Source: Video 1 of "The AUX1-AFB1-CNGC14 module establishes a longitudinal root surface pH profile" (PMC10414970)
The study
The authors image pH at the surface of living seedling roots with a fluorescent dye and test which proton pumps and auxin transport or signalling components shape it, in steady growth and after a change in gravity direction.

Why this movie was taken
It compares gravistimulated roots of wild type and mutants. Five-day-old seedlings in dye-containing agar medium were rotated about 90° on a vertical-stage spinning disk microscope, so roots lie roughly horizontal; gravity presumably points down the image. Top row: three Col-0 (wild-type) controls. Bottom row: aux1 (auxin influx carrier mutant), afb1 (auxin co-receptor mutant), cngc14 (calcium channel mutant), each apparently paired with the control above. Colour shows the 488/405 nm excitation ratio of the dye FS, which rises with pH; green seems to mean higher pH and magenta lower (no key printed). FS does not enter the root, so colour inside the root is not pH. Background colour differs between pairs. Root tips point left. Methods give one image every 2 min; the clock runs from 00 to 44 min. Scale bar 200 µm.

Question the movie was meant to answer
How do surface pH around the root and root tip direction behave over time after gravistimulation, and do the mutants differ from wild type?

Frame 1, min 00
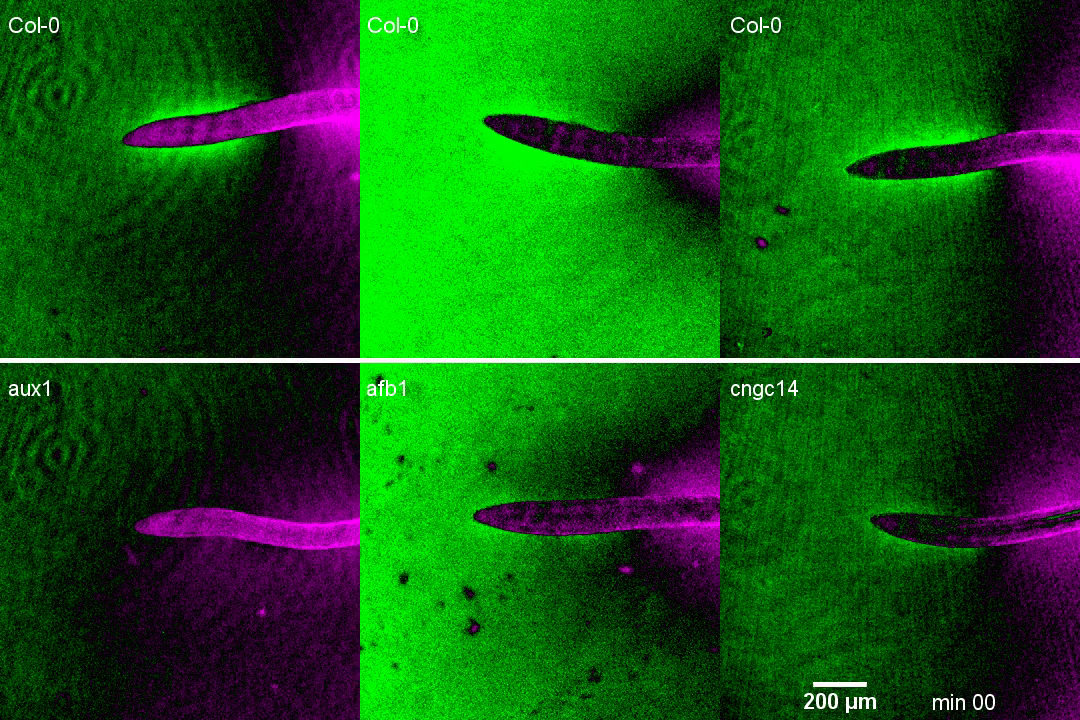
An Arabidopsis root tip senses gravity in its columella, where starch-filled statoliths sediment. From other work, auxin is then redirected to the lower flank and carried shootward through the lateral root cap and epidermis, with AUX1 driving uptake. AFB1 and CNGC14 act in the rapid response that raises cytosolic calcium, alkalinizes the surface and slows elongation. Plasma membrane H+-ATPases oppose this by exporting protons, which loosens walls. Greater elongation of the upper flank should then bend the tip downward. The mutants test which steps set the surface pH and its asymmetry.

At the start, wild-type roots already hold two surface pH domains: FS reports a relatively alkaline zone along the flanks behind the tip, probably the transition zone region, and acidic medium around the older, shootward root. In the left and right controls the alkaline zone lies along both flanks; in the middle one it looks broader below, though near-saturated signal makes that uncertain. The aux1 root lacks an obvious alkaline zone, afb1 shows little above its bright background, and cngc14 has a weak one. This suggests that auxin uptake and rapid signalling help maintain the domain even before bending. All roots lie near horizontal, but their tilts differ, so later curvature must be judged against each root's own starting angle.

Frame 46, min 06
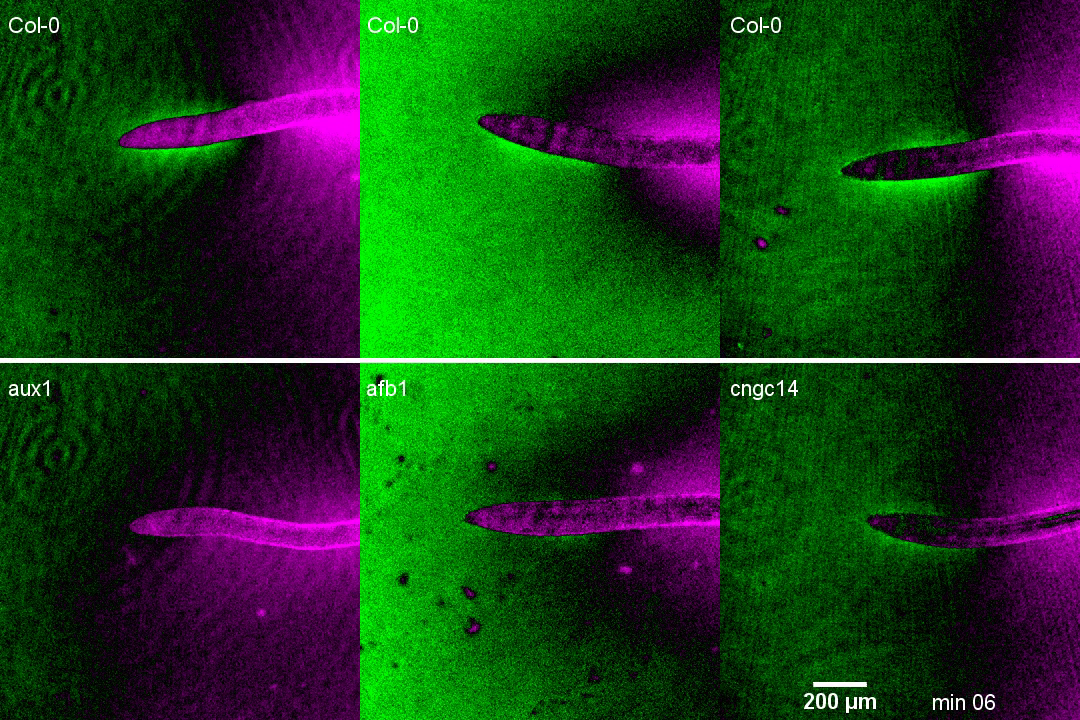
Wild-type roots convert the two-sided alkaline domain into an asymmetric one very fast: by min 02 FS already reads higher below than above in all three, before bending. In the left root the upper flank loses signal while the lower flank stays alkaline. In the right root the upper flank, slightly the more alkaline at the start, fades while the lower band gains. In the middle root acid medium spreads tipward along the upper flank, leaving an alkaline band below. Auxin redirected to the lower side probably sustains net proton influx there, while the auxin-depleted upper epidermis lets H+-ATPase export dominate. This speed fits signalling that does not need new transcription, although some minutes may have passed between rotation and clock zero.

The aux1 root shows no comparable asymmetry, afb1 at most a faint lower band, and cngc14 a weak signal with a small lower bias but no clear shift yet. Acid zones expand around mutant roots too, so proton export evidently continues. All tips advance; afb1 moves about 30 µm against 15–20 µm in the other measured roots, perhaps because growth inhibition is weaker, though it is a single root.

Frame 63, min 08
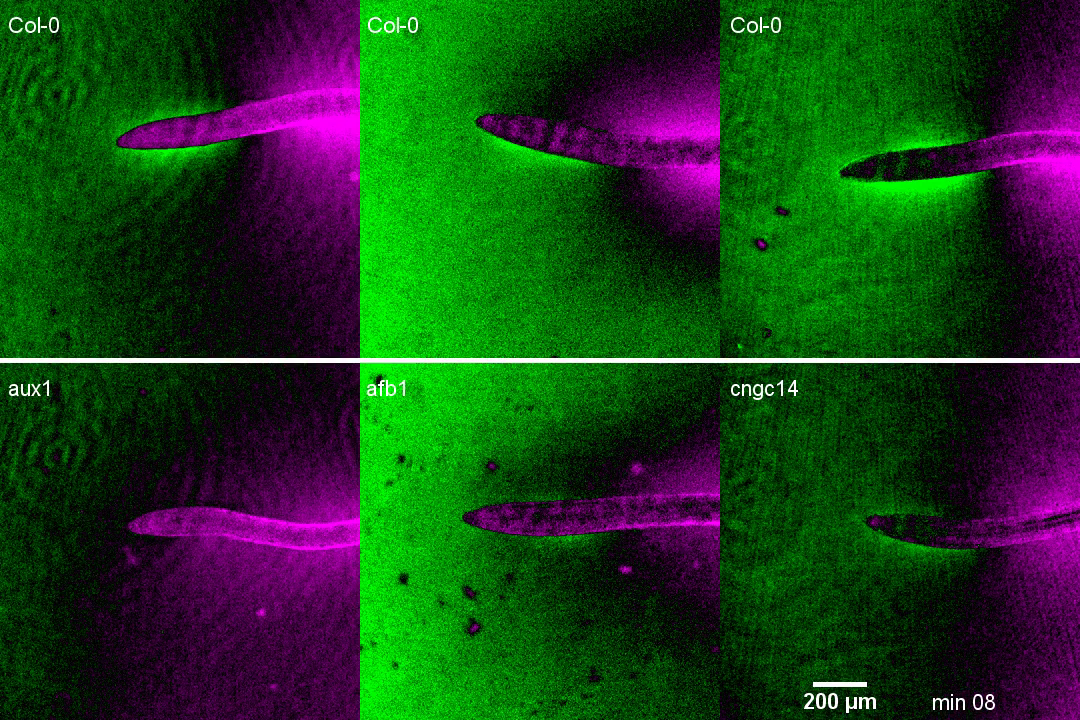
Wild-type roots hold the asymmetry they have established rather than visibly strengthening it. In the right control FS rises everywhere: the medium brightens, the upper rim gains, and the lower band gains less because it is already near saturation. The rise is therefore probably a field-wide ratio shift, and it hides any separate change in lower-side proton influx. In the middle control the upper flank stays acid beside a steady lower band, and the left control changes little.

The cngc14 root behaves differently. Its lower band becomes more alkaline while its medium turns slightly more acid and its upper flank does not gain, so a local increase in net proton influx below is probably beginning. Redirected auxin probably still reaches the lower epidermis without this calcium channel and biases the flanks a few minutes later than in wild type. The aux1 root still shows no alkaline band. The afb1 root keeps a faint lower one, and its slight brightening is shared by its medium. Tips advance slightly, so growth continues in all genotypes.

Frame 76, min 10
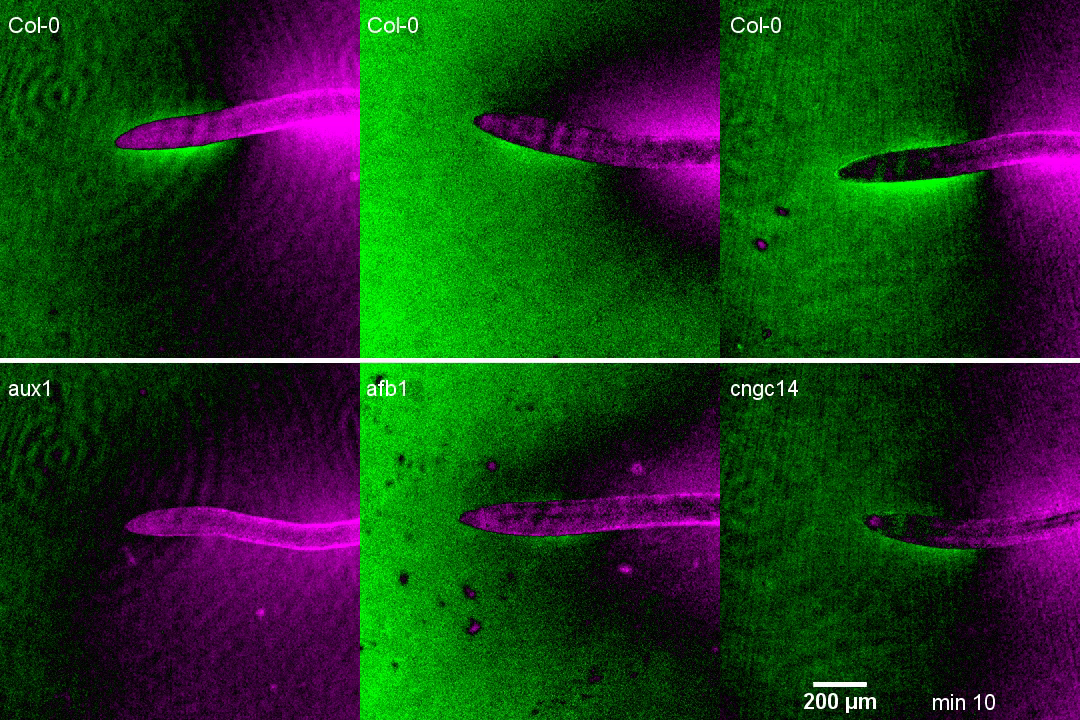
Wild-type roots keep net proton influx dominant on the lower flank. In the right control FS falls along the upper rim more than along the lower band as the medium dims, so the difference between flanks grows again after the field-wide rise at min 08. In the left and middle controls it persists. Auxin probably sustains the lower-side influx, while the upper epidermis returns toward proton export. The tips have turned by less than about 2° since the start, so the surface pH difference precedes clear bending.

The cngc14 root is now clearly asymmetric: its lower band has sharpened while the upper flank fades. In root hairs, auxin-triggered proton influx is absent without CNGC14 [PMC5862985], so this lower band suggests that another route contributes here, or that export is locally reduced. The afb1 root keeps only a faint lower band, with the first slight excess over its upper flank, as acid medium spreads further around its shootward part. The aux1 root still lacks an alkaline band. The afb1 and aux1 tips creep forward at least as far as their controls, consistent with ongoing elongation.

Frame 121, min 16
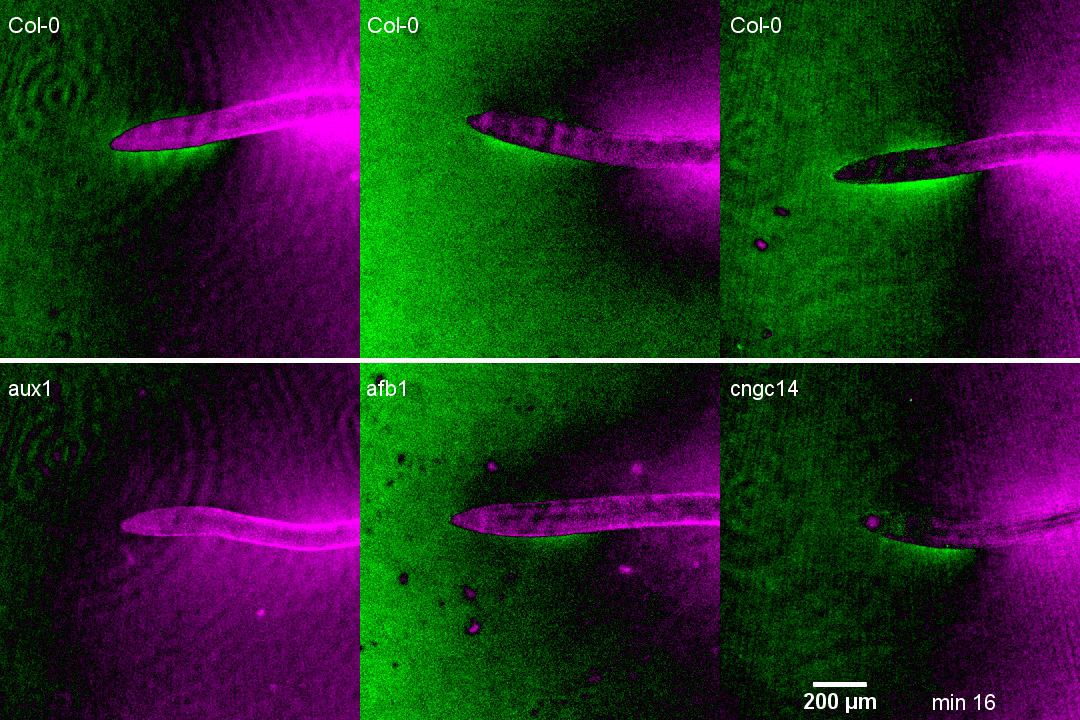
Wild-type roots are starting to bend while proton influx stays dominant on the lower flank. Measured from each root's own starting angle, the tips have turned downward by about 2–3° in the left and right controls and between 1 and 2° in the middle one. FS reports a strong lower band in the left and right roots and a clear one in the middle root, while the left root's upper flank loses most of its remaining alkalinity. The right root keeps a weaker alkaline rim above. Lower-side growth inhibition by auxin probably drives the turn.

The cngc14 root strengthens its asymmetry: its lower band holds while acid medium advances tipward along the upper flank. Auxin redistribution therefore probably still works without CNGC14, yet this root has not measurably turned. The afb1 root now shows a modest but consistent lower-side bias and has begun to turn by roughly 2°. The aux1 root shows neither an alkaline band nor a turn.

All tips elongate. The afb1 tip advances somewhat more than its control, but aux1 does not, so weaker growth inhibition in aux1 is not supported here.

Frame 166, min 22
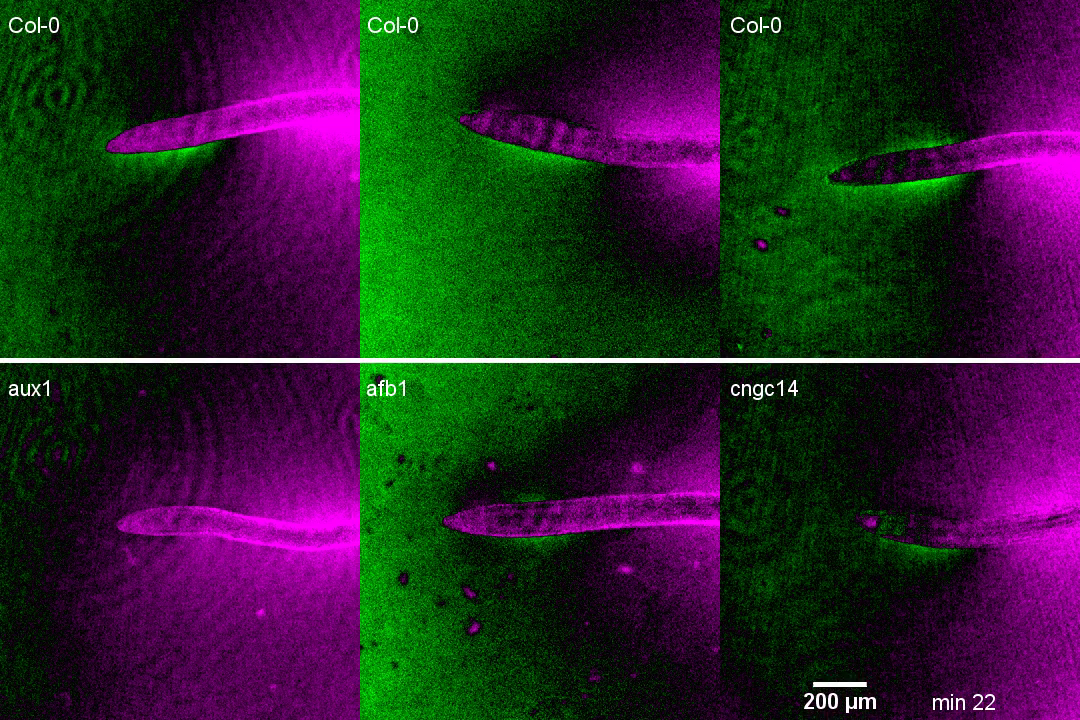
Wild-type roots keep net proton influx on the lower flank and continue to bend. Since the start, the left and right tips have dropped about 30 µm and turned 3–4°, and the middle tip has moved level despite its upward-tilted axis, a turn of 2–3°. The afb1 root has turned about as far. The aux1 root has not turned, and cngc14 by no more than about 1°. In the right control FS signal below the root narrows after about min 18 while the medium dims and the upper rim persists; its asymmetry is therefore weaker but not lost. Acid medium now reaches nearly to the tip along the middle control's upper flank, consistent with H+-ATPase export dominating there.

The afb1 root now has a faint alkaline patch on the upper flank. It is smaller and weaker than the band below, so the lower-side bias shrinks at this time point without vanishing. The upper epidermis can therefore still favour proton influx, and AFB1 may matter more for strong lower-side influx than for all alkalinization. The cngc14 root keeps its lower band in darkening medium, and aux1 still has none. The afb1 tip does not outpace its control over this interval, which weakens the earlier hint of reduced growth inhibition.

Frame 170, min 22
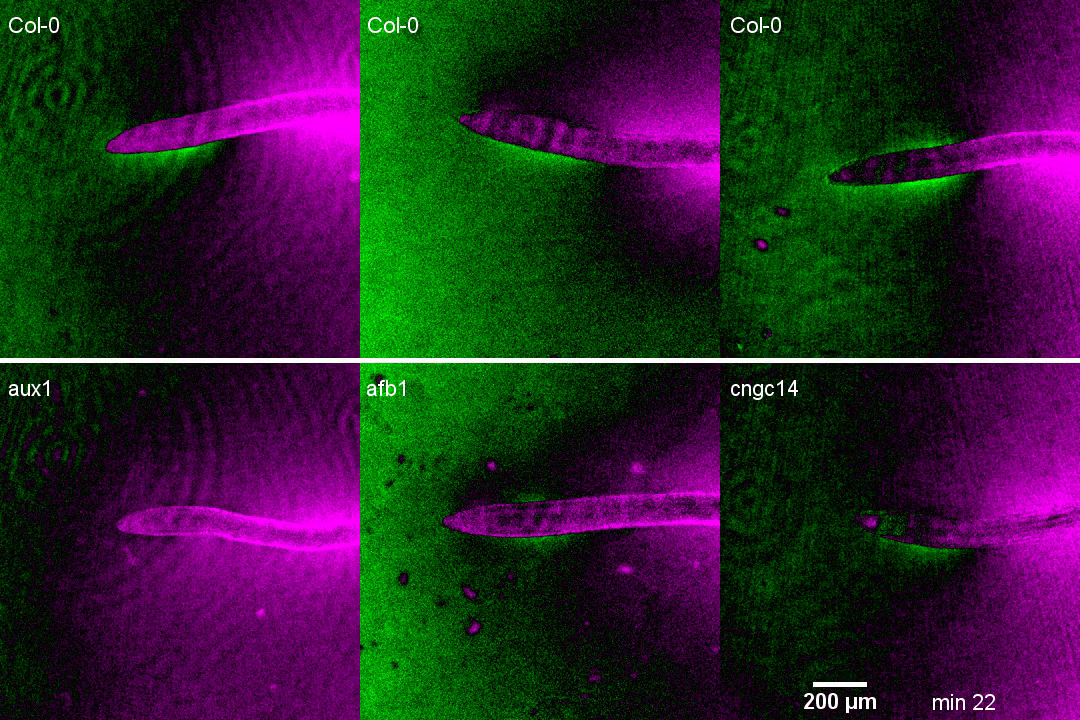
The roots show no new behaviour here: the clock still reads min 22 and every surface pH pattern and tip position is unchanged, so this is the same time point held on screen. The stillness therefore says nothing about whether growth, bending or proton flux has paused.

The held view does support the contrast between genotypes. All three wild-type roots keep their strongest alkalinity along the lower flank behind the tip, consistent with auxin-driven net proton influx there. The cngc14 root has a similar but weaker lower band, and aux1 has none. In afb1 the lower band is longer and brighter than the small upper patch, so a weak lower-side bias remains, probably because some auxin response persists without AFB1.

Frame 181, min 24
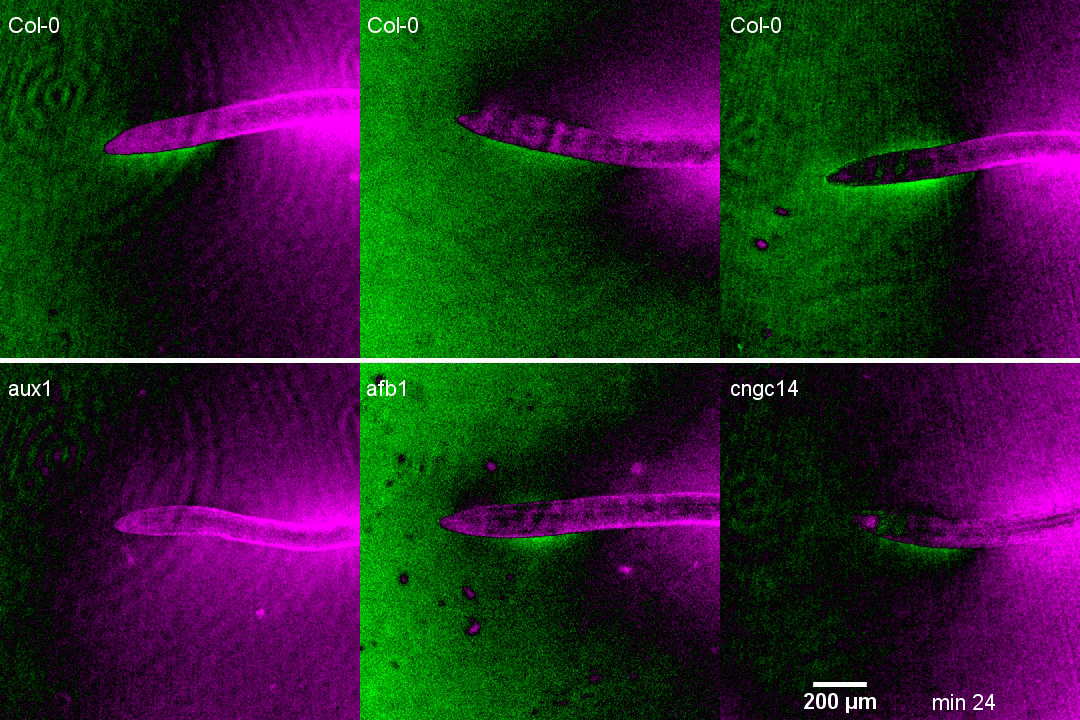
The afb1 root shows a stronger lower-side bias in surface pH at this time point. FS reports a brighter, longer alkaline band along the lower flank behind the tip, while the small upper patch stays faint. The medium around this root also shifts toward higher ratio, but the lower band gains clearly more than the medium and the upper flank hardly changes, so net proton influx probably increased below. Redirected auxin probably still reaches the lower epidermis without AFB1, and other TIR1/AFB receptors may drive the influx. One time point cannot show whether the gain lasts.

Wild-type roots keep their lower bands. The right control brightens along both flanks together with its medium, so its asymmetry hardly changes. The cngc14 root holds its lower band while its surrounding medium acidifies slightly; aux1 still has none, consistent with a need for auxin uptake. Most tips creep forward by only 5–12 µm, too little to add measurable curvature in one step.

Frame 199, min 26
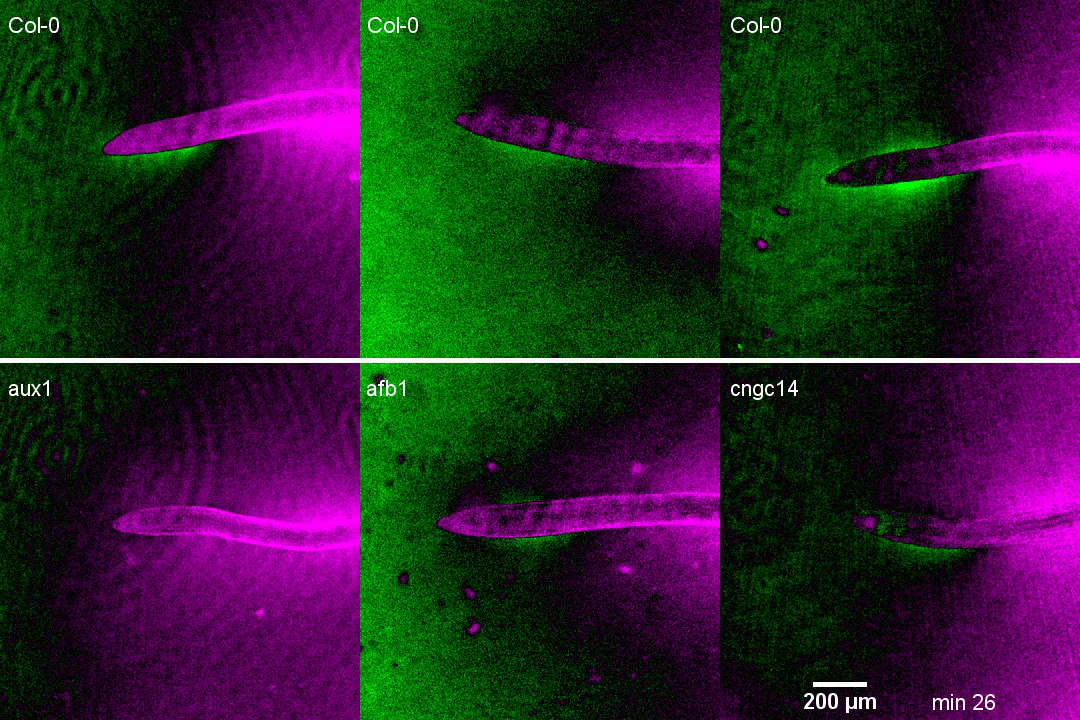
The afb1 root does not hold the extra lower-side gain of min 24. FS reports a weaker lower band, still stronger than the faint upper patch, and the surrounding medium has also dimmed. The extra influx was therefore brief, or partly a fluctuation across the field. What lasts is a small lower-side bias, consistent with a weak auxin response without AFB1.

In the right control the upper rim becomes slightly more alkaline beside a strong lower band, although its medium does not brighten to match. The upper epidermis therefore probably shifts a little toward net proton influx. The left and middle controls keep their lower-side asymmetry, cngc14 keeps its weaker lower band, and aux1 has none.

Tips in all genotypes advance by about 5–12 µm, so elongation continues without the normal pH pattern. Bending has accumulated: since the start, the left and right controls have turned about 5° downward, the middle one 2–3° and afb1 3–5°, whereas cngc14 has turned only about 1° and aux1 not at all.

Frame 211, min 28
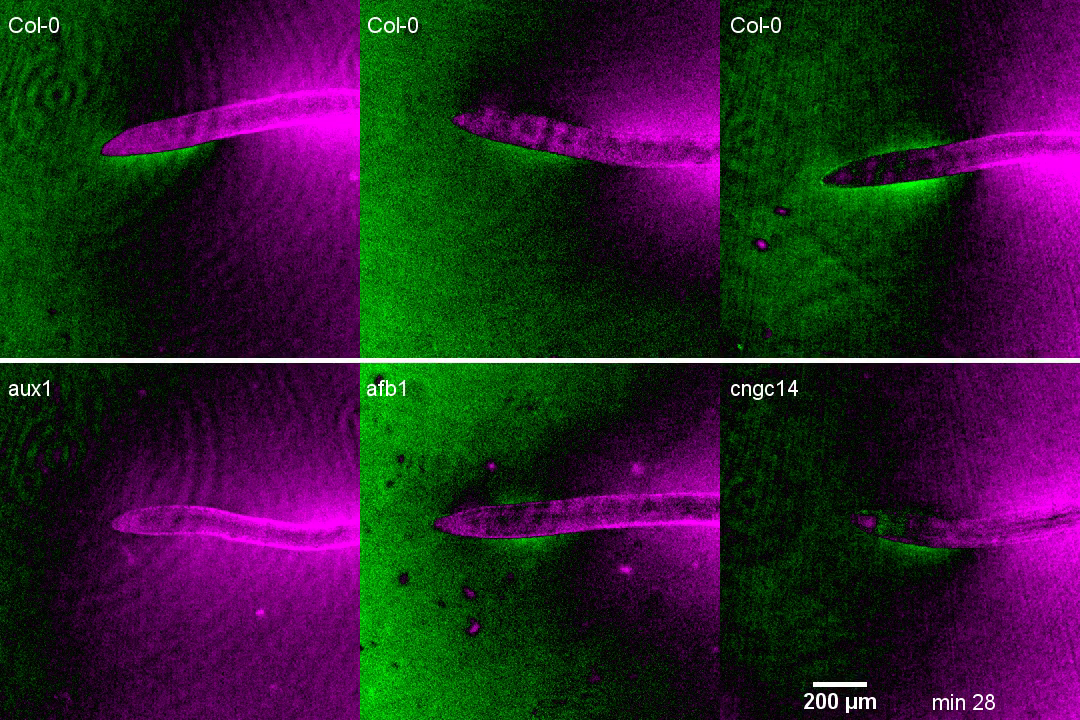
Wild-type roots hold net proton influx on the lower flank while elongation continues. In the middle control FS drops across much of the medium and the lower band falls by about the same amount, so the band's excess over its surroundings is unchanged. The root's own surface flux, probably sustained by auxin, therefore seems steady beneath a field-wide shift. The acid area below its older part looks larger, but the same shift makes stronger H+-ATPase export uncertain. The left and right controls keep their lower bands, and the right root's upper rim eases back slightly, within its earlier fluctuations.

The afb1 root's lower band looks a little brighter, but its medium brightens too, so I read only the same small lower-side bias. The cngc14 root keeps its weaker lower band, and aux1 none.

Tips advance by about 5–12 µm, least in cngc14. The left and right control tips edge slightly downward, continuing the slow turn that has built up since the start.

